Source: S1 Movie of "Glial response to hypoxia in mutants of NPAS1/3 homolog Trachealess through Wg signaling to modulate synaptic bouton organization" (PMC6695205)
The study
The authors work with Drosophila larvae mutant for trachealess (trh), a gene known for its role in forming the tracheal (airway) system, and with larvae raised at different oxygen levels. They examine the synapses between motor neurons and body-wall muscles, the glia, and larval movement.

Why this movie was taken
It is the control recording for the crawling part of the study. It shows one w1118 larva (used as wild type), mid-third instar, untreated. The caption says it is crawling freely; the frames show it in a straight channel, which matches the paper's forward-crawling assay: a tunnel about 1 mm wide made in 2% black agar, filmed through a Leica S8 APO stereomicroscope. Single panel, ordinary light, with no fluorescent marker; colours carry no label information. Played at real speed (1x), 8.6 s in total, 258 frames, of which only about 106 are distinct, so many are repeats. No clock or scale bar is visible.

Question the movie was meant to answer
How do the front and rear ends of a wild-type larva move during forward crawling strides?

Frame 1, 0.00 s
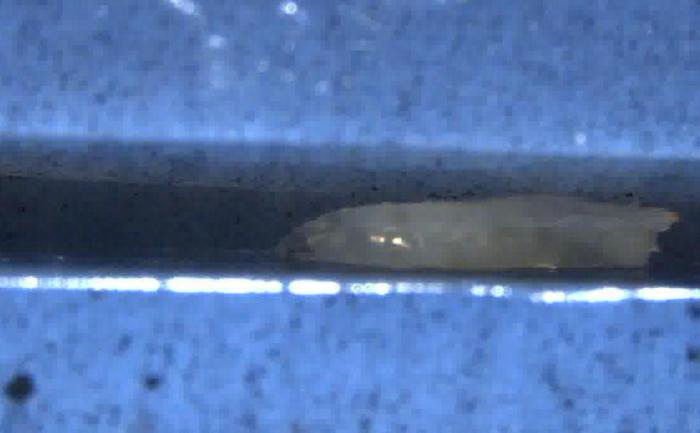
The larva is a soft-bodied crawler with no limbs: a segmented tube of body-wall muscle under cuticle, pressurised by hemolymph, so muscle shortening in one place can be turned into extension elsewhere. Each segment's muscles are driven through glutamatergic neuromuscular junctions by motor neurons in the ventral nerve cord. In other work on forward crawling, the tail contracts first, the gut and other viscera slide forward early, and a contraction wave then passes segment by segment to the head, which extends and takes a new hold with the mouth hooks. Sensory feedback from the body wall helps keep the wave quick. This wild-type animal sets the reference for how the two ends move in each stride; in trh mutants, altered synapses or oxygen supply could disturb that rhythm.

Here the larva lies lengthwise in the channel, which leaves it little option but to go forward or back. Its tapered end, with dark material at the tip that is probably the mouthparts, faces the open channel; the blunt end carries an orange-brown point, probably a posterior spiracle, where the main tracheal trunks open. The head looks narrow and the trunk broad, but one frame cannot tell whether a wave is under way or the larva is between strides.

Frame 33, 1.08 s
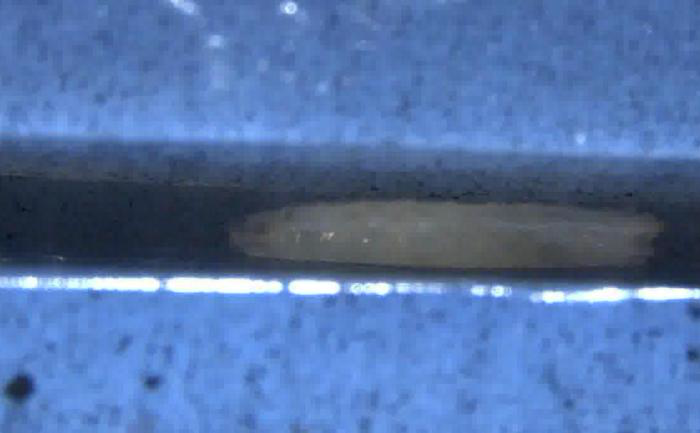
The larva is going forward, and its two ends move in turn. At first both hold nearly still. Between about 0.3 and 1.1 s the head extends by roughly an eighth of a body length, in steady steps. The tail stays almost in place until about 0.85 s; by 1.08 s its end is narrowing and blurred, with the spiracle point less prominent, so it is starting to draw forward. The camera renewed the view only about every quarter second, so shorter delays cannot be read.

With the rear fixed while the front advances, the larva becomes nearly a tenth longer and slightly slimmer. That fits a hydrostatic skeleton, in which hemolymph volume is nearly constant, so circumferential narrowing lets the head push out. In other work on larvae crawling at moderate speed, the mouthparts unhook before the tail contracts, and transverse muscles shorten together during that interval (PMC10409504). The tail was probably the anchor, gripping by its ventral cuticle.

A dark patch in the posterior trunk, probably gut contents, moves forward by about 8% of body length while the lower tail edge has hardly moved. Either the gut slides ahead of the tail or the rear segments lengthen; the view does not separate these.

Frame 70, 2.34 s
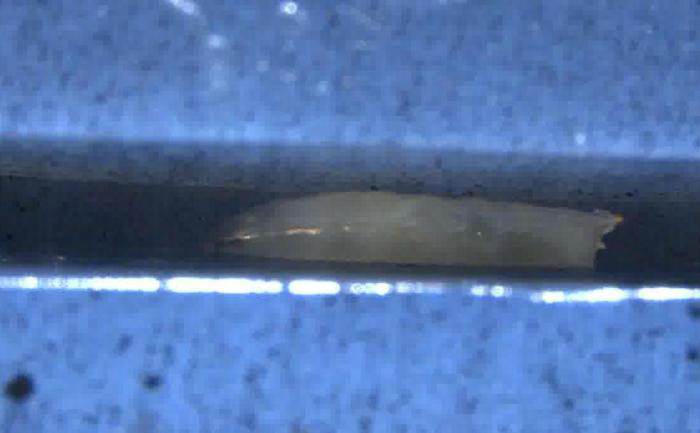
The larva now brings up its rear, completing the step that its head began. The tail is drawn forward by roughly 14% of body length, about 10% of it by 1.32 s and the rest by 1.59 s, while the head barely moves. The body shortens by about 8% and its front half deepens, as expected when longitudinal muscles contract around a nearly constant volume of hemolymph.

During the main pull the rear half of the trunk travels forward almost as one block with the tail, while the front quarter keeps its place, so the shortening lies mainly between them. This resembles the piston-like phase described in other work, in which the tail carries the viscera forward. The anchor has probably switched to the front, perhaps to the mouth hooks, though their grip is not resolved.

The head tip then tapers down toward the near wall, and both ends nearly hold still. The tail's lower edge sits close to that wall and the spiracle point stands out again, suggesting that the posterior segments have relaxed and replanted. In other work the segmental contraction wave crosses the trunk after the tail contracts and before the mouthparts next unhook (PMC10409504), so this stillness of the ends is probably not a rest, although no segment's contraction can be followed here.

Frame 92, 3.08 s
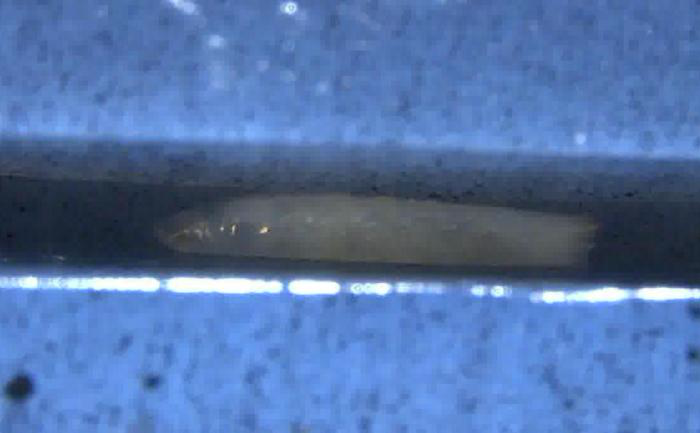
The larva begins its next step with the same order at its two ends: head first, tail after. Both nearly hold until about 2.5 s, then the head extends by roughly 15% of body length in all, mostly by 2.84 s, while the tail creeps only slightly. The body lengthens by about a tenth and its front becomes slimmer, again as expected if hemolymph pressure pushes the head out from a rear anchor.

By 3.08 s the tail has begun to draw forward by 2 to 3%, its spiracle point becoming less distinct. The head tip barely advances, but the shoulder just behind it moves up and the head looks blunter, so the anterior segments are probably bunching toward a new front anchor.

The dark patch, probably gut contents, again leads the tail: it shifts forward by about 8 to 9% of body length in this interval, and the gap between it and the tail widens by about a quarter. That repeats the first step, so contents or rear segments are shifted forward before the tail itself is pulled. Head extension recurs after roughly 2 s.

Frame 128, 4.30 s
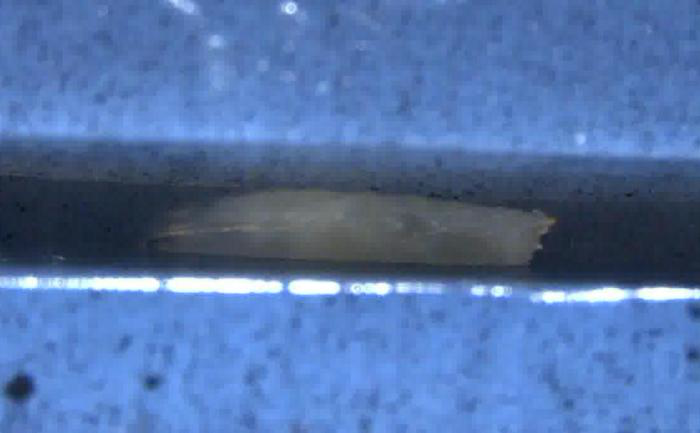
The larva completes its second step by bringing up its rear, again about 2 s after the last time. The tail jumps forward by roughly 9% of body length by 3.31 s, its end blurred by speed, and by another 4% by 3.58 s. It then stays put, with the spiracle point and surrounding fleshy projections sharp again, so the posterior segments have probably replanted.

The body shortens by about 12% and its front half bulges, as expected if longitudinal muscles contract. The rear half of the trunk again moves as a block with the tail, while the front quarter hardly shifts. The head tip draws back by about 2%, but the glints just behind it keep their place; the front probably held, and only the tip retracted.

As the tail finishes its pull, the dark patch slides rearward by about 3% of body length and ends close to the tail again. The gut may be recoiling after its forward push, or the rearmost segments may be shortening; the view does not decide.

From 3.8 to 4.1 s the head creeps out to about its former position and lies low against the near wall. Both ends are then almost still. A contraction passing segment by segment remains unseen.

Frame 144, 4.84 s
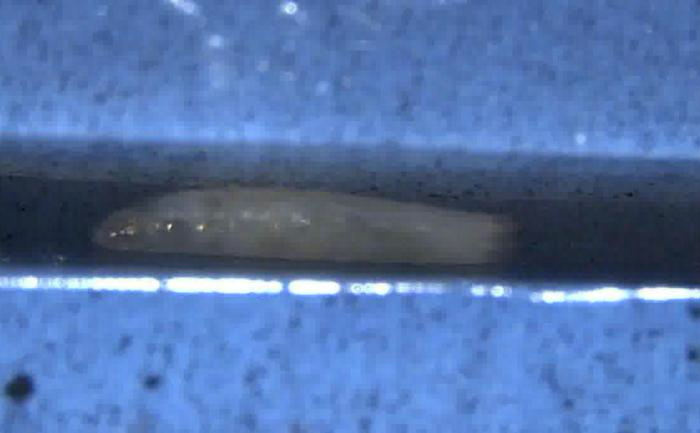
The larva takes its third step, head first again, but now the tail follows before the head has stopped. The head advances by about 15% of body length from 4.3 s, most of it by 4.57 s. Over the first half of this the tail edges forward by no more than 4%, so the body lengthens by roughly 7%. By 4.84 s the tail has moved up another 6%, its spiracle and projections blurred, as the head gains about 4 to 5% more.

This overlap suggests that posterior longitudinal muscles shorten while hemolymph pressure still extends the front: the rear tapers while the front stays deep and rounded. With views only every quarter second, the two movements could also follow each other closely within the last interval. The rear grip has probably been released. The rear half of the trunk again moves forward with the tail, and the dark patch has once more drawn ahead of it, by about a quarter more than its resting distance.

Head extension recurs after just under 2 s, a fairly regular rhythm consistent with central patterning.

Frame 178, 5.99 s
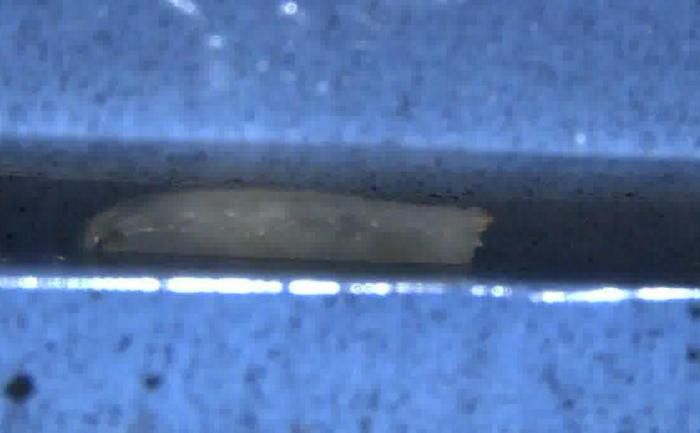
The larva finishes its third step by pulling in its rear. The tail advances a further 7% of body length by 5.07 s, while the head gains about 1%. The body therefore shortens, as expected from contracting longitudinal muscles and a front anchor that holds without slipping.

The lower tail edge then stops, and the spiracle point and fleshy projections are sharp by 5.3 s, suggesting that the terminal segments relax and re-extend once replanted. This is the third such pull, settling about 1.5 s after the last one, somewhat sooner than the 2 s before.

While both ends hold, the tissue of the rear third, including the dark patch that is probably gut contents, slides back by about 3% of body length between 5.1 and 5.3 s. The same recoil followed the second pull and, more weakly, the first, so it looks like a regular part of the stride: viscera settling back, or rear segments shortening. The patch stays visible for the rest of the interval.

Until about 5.8 s the ends are almost still. The head then creeps out slightly and tapers toward the near wall, its dark mouthparts clear, perhaps reaching for a new hold.

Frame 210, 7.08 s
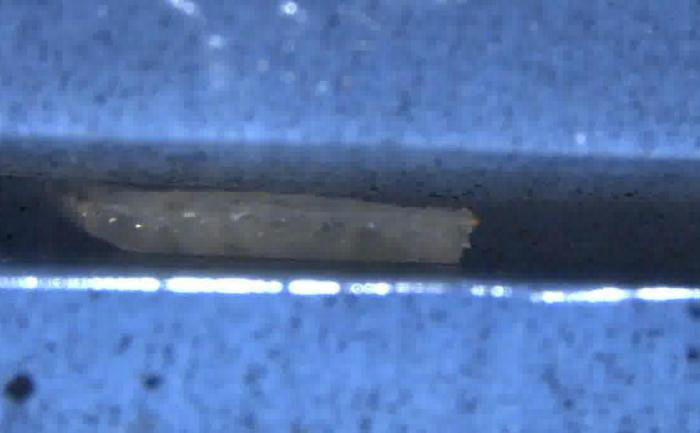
The larva starts a fourth step but does not complete it: the head extends, withdraws, then bends aside. The head gains roughly 9% of body length by 6.05 s and a few percent more by 6.31 s, while the tail follows by only 2 to 3%, so the body lengthens as before.

By 6.55 s the tip has drawn back about 5 to 6% and looks blunt. The tail stays put, so the anterior segments probably shortened against the rear anchor without a firm front hold; foreshortening from a turn could contribute. By 6.82 s the narrow front end bends sideways toward the opposite wall, and it is still turned there at 7.08 s. Only the front quarter takes part: from 6.3 s the rest of the trunk is almost motionless. Asymmetric contraction of anterior segments drives such head sweeps in other work (PMC3156121), and larvae there broaden their rear contact before sweeping (PMC11265794). What triggered this one is unknown.

The dark patch has moved ahead of the tail as in earlier steps and stays there, so the rear seems ready for a pull that is now overdue and has not appeared.

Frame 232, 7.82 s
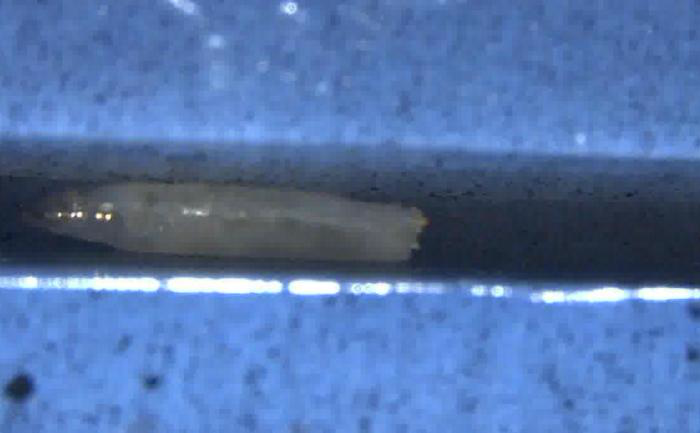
The larva straightens its head and then pulls up its rear, completing the interrupted step about 0.7 to 1 s later than the earlier rhythm would predict. By 7.31 s the front end points forward again, although it is still held off the near wall, and the tail is still planted. The tail then advances roughly 13% of body length by 7.82 s, its projections blurring and then sharpening. Swinging straight carries the head tip forward, but once the tail moves the tip gains only a few percent and the surface behind it stays in place. The body therefore shortens by about a tenth, as in the earlier pulls.

The rear half of the trunk again travels as a block with the tail, and the trunk deepens in front as the rear tapers. That fits the piston-like carriage of viscera described in other work, pushing against a front that is nearly stationary, although here the front seems to be held away from the wall.

The bend probably delayed the stride, perhaps because head turning and forward crawling compete for the same motor circuits. The fourth step was therefore interrupted rather than abandoned, unless this is a fresh one.

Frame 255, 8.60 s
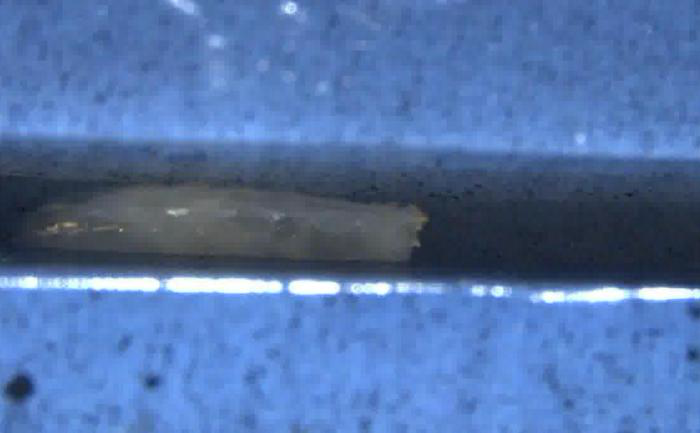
The larva ends the movie in the quiet part of its stride, with both ends almost still while the body between them readjusts. The spiracle point and fleshy projections stay sharp and in place, so the rear is probably replanted. By about 8.05 s the rear third of the trunk, with the dark patch that is probably gut contents, has slid back by 2 to 3% of body length, as after the earlier tail pulls. The patch becomes clearer because the rear is no longer moving.

Between 8.09 and 8.33 s the front end, held off the near wall since the bend, tapers and settles against it, perhaps to take a new hold, and it creeps forward by about 4% by the end. The trunk's outline shows no bulge travelling toward the head, so a contraction wave may be crossing the trunk now, as the order seen in other work would predict, but it is not visible.

Earlier head extensions began roughly 0.7 to 1 s after the tail settled, so the movie stops about when the next would be due; the last slow advance of the head could be its beginning.

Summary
The larva crawls by coupling segmental body-wall muscles to pressurised hemolymph: shortening in one region extends another, and the ends take turns as anchors. In other work, motor neurons in the ventral nerve cord drive these muscles in a tail-to-head wave. Here the larva moved forward about 0.6 body lengths in 8.6 s, roughly 15% per stride. In its first three steps the head extended from about 0.4, 2.5 and 4.3 s while the tail stayed nearly in place, so the body lengthened and slimmed somewhat. The tail then caught up, settling by about 1.6, 3.6 and 5.1 s, and the body shortened. In each main pull the rear half of the trunk travelled with the tail almost as a block while the front quarter stayed put, like a piston. Between steps both ends nearly held still. The fourth step was interrupted: the head extended by 6.31 s, drew back by 6.55 s, bent aside until about 7.1 s and straightened by 7.31 s. The tail advanced only between then and 7.82 s, against a nearly stationary front. A segment-by-segment wave was never seen.

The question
The movie answers this clearly for the order of end movements in this larva, but only partly for the mechanism. From rest, the head leads and the tail follows roughly 0.5 to 0.8 s later with a quicker pull; regular steps recur about every 1.7 to 2 s. The two overlap in the third step, near 4.6 to 4.84 s. Head-first order does not contradict a tail-first wave: in other work the mouthparts unhook before the tail contracts, this interval shrinks to almost nothing in fast crawling, and the wave crosses afterwards (PMC10409504). The still periods here probably contain that crossing. A stride of nearly 2 s is slower than the 1.07 s reported for third-instar larvae elsewhere (PMC9199175), which would leave room for a long head-first phase. The view was renewed only about every quarter second, roughly 36 separate images, so exact delays are blurred. Anchors are inferred, and one larva cannot show normal variation or any difference in trh mutants.

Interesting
First, the tail pull came about 0.7 to 1 s late when the head withdrew and bent (6.55–7.31 s), while the trunk behind the front quarter stayed almost motionless. Head turning may suppress the start of a crawling wave, or a failed front hold may withhold a sensory go-ahead. The delay is clear, the cause a guess. Calcium imaging of motor neurons, with and without silencing proprioceptors, could separate these.

Second, a dark patch in the rear trunk, probably gut contents, drew ahead of the tail in every step before the main pull. After each pull it and the tissue around it slid back by about 1.5 to 3% of body length while the head stayed in place. The repetition over four strides makes the movement fairly secure, but visceral sliding and changing length of the rear segments cannot be told apart. Fast imaging of labelled gut and muscles would decide.

Third, the head tip drew back about 2% in the tail pull near 3.3 s, yet the surface just behind it did not move. The tip probably retracted without the front anchor slipping; confidence is low to moderate, because the tip is faint. Close-up filming of the mouth hooks on agar of different stiffness would test this.

